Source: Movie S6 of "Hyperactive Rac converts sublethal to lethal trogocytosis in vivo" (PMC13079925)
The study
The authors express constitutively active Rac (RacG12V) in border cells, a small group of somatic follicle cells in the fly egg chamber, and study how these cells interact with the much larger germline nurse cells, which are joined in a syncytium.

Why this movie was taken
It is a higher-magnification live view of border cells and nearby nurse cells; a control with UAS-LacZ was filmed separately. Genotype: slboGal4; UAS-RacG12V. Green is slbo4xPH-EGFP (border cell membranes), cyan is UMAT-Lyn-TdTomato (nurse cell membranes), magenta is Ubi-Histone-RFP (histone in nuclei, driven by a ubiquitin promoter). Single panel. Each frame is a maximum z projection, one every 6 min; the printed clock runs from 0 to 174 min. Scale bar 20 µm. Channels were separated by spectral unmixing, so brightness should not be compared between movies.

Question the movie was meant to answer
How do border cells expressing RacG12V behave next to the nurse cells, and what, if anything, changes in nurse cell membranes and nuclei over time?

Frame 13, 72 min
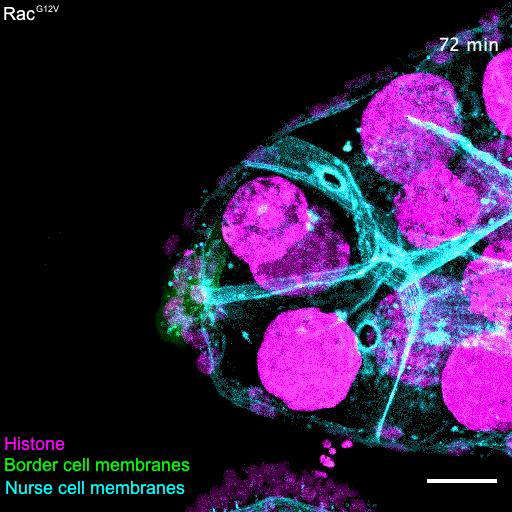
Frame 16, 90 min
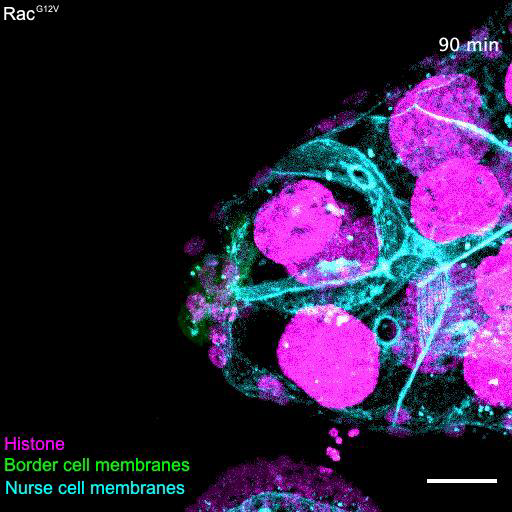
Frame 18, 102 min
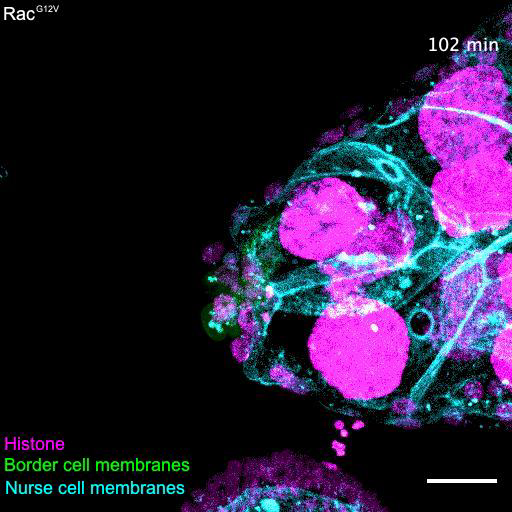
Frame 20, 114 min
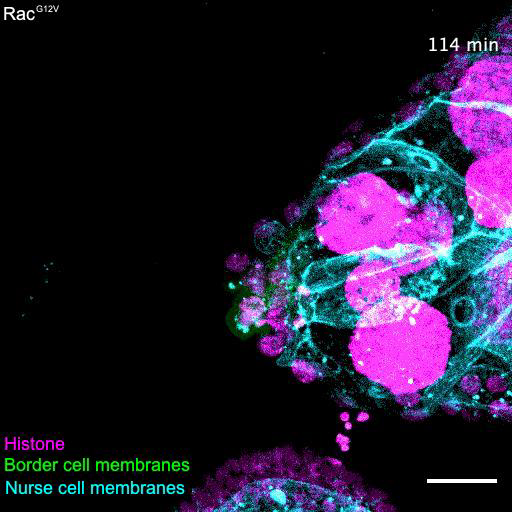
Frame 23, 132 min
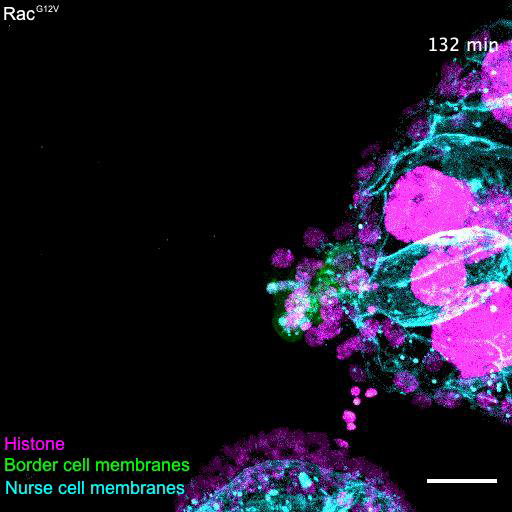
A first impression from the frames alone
Non-invading RacG12V border cells accompany a tissue-scale germline retraction that begins long before chromatin collapse. Seen: the tip shifts slightly by 60-72 min, moves fastest at about 100-135 min, then slows. The nurse cells withdraw faster than the tip while the adjacent chamber stays put. Nuclei remain large and mostly smooth for over an hour after onset. Inference: volume loss or contraction of the connected germline is an early step, upstream of nuclear death and not its result. It involves cells the border cells do not visibly touch, so a signal or ion imbalance could spread through the syncytium, or other slbo-expressing follicle cells could act at the rear. Slippage or tilt may add to the motion.

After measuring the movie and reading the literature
Egg chamber shrinks before its nuclei collapse
In one filmed fly egg chamber whose border cells carry always-on Rac, the front pulls back by about 45 µm, starting roughly 100 minutes before the visible nurse cell nuclei condense; the source paper already reports and measures this shrinkage.

The limits come first. Movie S6 shows one egg chamber without its rear pole, so it cannot measure volume or separate shrinkage from sliding. Until about 108 min its tip, lower nucleus and upper ring canal move almost as a block; the nurse cells outpace the tip only afterwards, by about 13 µm. The neighbouring chamber also moves a little, and histone display saturates.

The retraction itself is real. The front edge is steady for 48 min, creeps from about 54 min, runs at about 0.6 µm/min between 96 and 132 min, pauses, and moves again, about 45 µm in total. The one nucleus that segments cleanly keeps its area through 90 min, and visible chromatin clumps only around 156-162 min. The visible order in this chamber is retraction, then collapse about 100 min later.

Does it reflect shrinkage? Of three other untreated RacG12V movies opened, one (S4) shows both poles. There, over 54 min, length falls 10% and outline area 7.6%, before condensation at 66-78 min. Independently of the outline, 3 of 4 distances between nurse nuclei fall, while 1 of 4 is unchanged, and two of them relax slightly by 66 min. S11 agrees by eye; S7 cannot be scored. The single LacZ movie opened, S10, keeps its shape. My attempts to measure the DIC movies failed because chambers merged with neighbours.

The cause is untested here. Q-VD significantly reduces shrinkage in the paper, and BAPTA-AM does so at p = 0.05, so shrinkage is not shown to be wholly upstream of the death machinery. In the one Q-VD movie opened, S12, the chamber still forms a neck and front lobe with no visible condensation, a weak lead for a mechanical contribution. Much early tip motion in S12 is bulk drift, by eye.

The main claim is already in the source paper: abstract, section heading, Fig. 4 title and plot, and step 2 of its model, with this movie cited for it. It also addresses the reader's side ideas: syncytial spread, a calcium dye, tracer exclusion and posterior slboGal4 cells. The nearest outside result opened is apoptotic volume decrease in cultured cells (PMC3901126). What remains is only added measurement, so the finding scores low.

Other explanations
1) Sliding or tilt as the main cause of motion in S6 (about 15%; likely as a contributor). For: near-rigid field to 108 min; in S12 by eye the rear edge travels with the tip early on. Against: 1 of 1 measurable chamber (S4) shortens with both poles in view and nuclei draw together; follicle cells bunch at the front in S6. 2) Squeezing by epithelium or germline contractility rather than ion-driven volume loss (cannot be tested here; perhaps 30% as a contributor). For: 1 of 1 Q-VD movie forms a neck and front lobe without visible condensation; BAPTA-AM reduces shrinkage, p = 0.05. Against: authors detected no calcium change. 3) Earlier condensation in off-screen nurse cells of S6 (about 10%). For: rear nuclei out of frame; the S9 caption says posterior nuclei lose their barrier first (Fig. 4E seen; movie not opened). Against: in S4 the visible nuclei are intact while length falls. 4) Slbo-expressing posterior follicle cells acting from the rear: possible. Fig. S5B shows caspase-positive posterior follicle cells before germline death in RacG12V; no test of whether they cause the shrinkage.

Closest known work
PMC13079925 (opened; source): same finding, citing this same movie, with controls, inhibitors and counts. Nothing of the main claim is left as new; only tip speed, the near-rigid motion to 108 min and the S4 length figures are additional measurements. PMC3901126 (opened, passages): apoptotic volume decrease in cultured lymphoid and HeLa cells; in HeLa it precedes caspase-8/9 activation and resists pan-caspase blockers. Same order in time; differs in being single cultured cells and in blocker resistance, since Q-VD reduces ovary shrinkage. PMC8228772 (opened, passages): review of nurse cell death controlled by follicle cells and of synchronous starvation death; no RacG12V border cells in passages read. PMC3430301 and PMC6613820 (search abstracts only, not opened): volume decrease upstream of MAP kinases in HeLa; stretch follicle cells killing nurse cells by acidification.

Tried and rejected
Phase correlation of the neighbour chamber (errors 0.3-0.7). Template tracks of the lower ring canal, junction, and all landmarks at the frame edge (low scores). S4 oocyte border (stuck at window edge). Green-to-oocyte distance in S10-S12 (picked legend text and an unstable dark mask). DIC outline in S10-S12: chambers merged with neighbours and the frame edge. The merged areas rise 14% in LacZ S10, fall 11% in S11 and fall about 6%, unevenly, in S12; the direction fits but they are not single-chamber measurements, so they are not used as evidence. S6 outline area (falls because tissue leaves the frame). S4 outline after 60 min (expands again as follicle cells brighten).

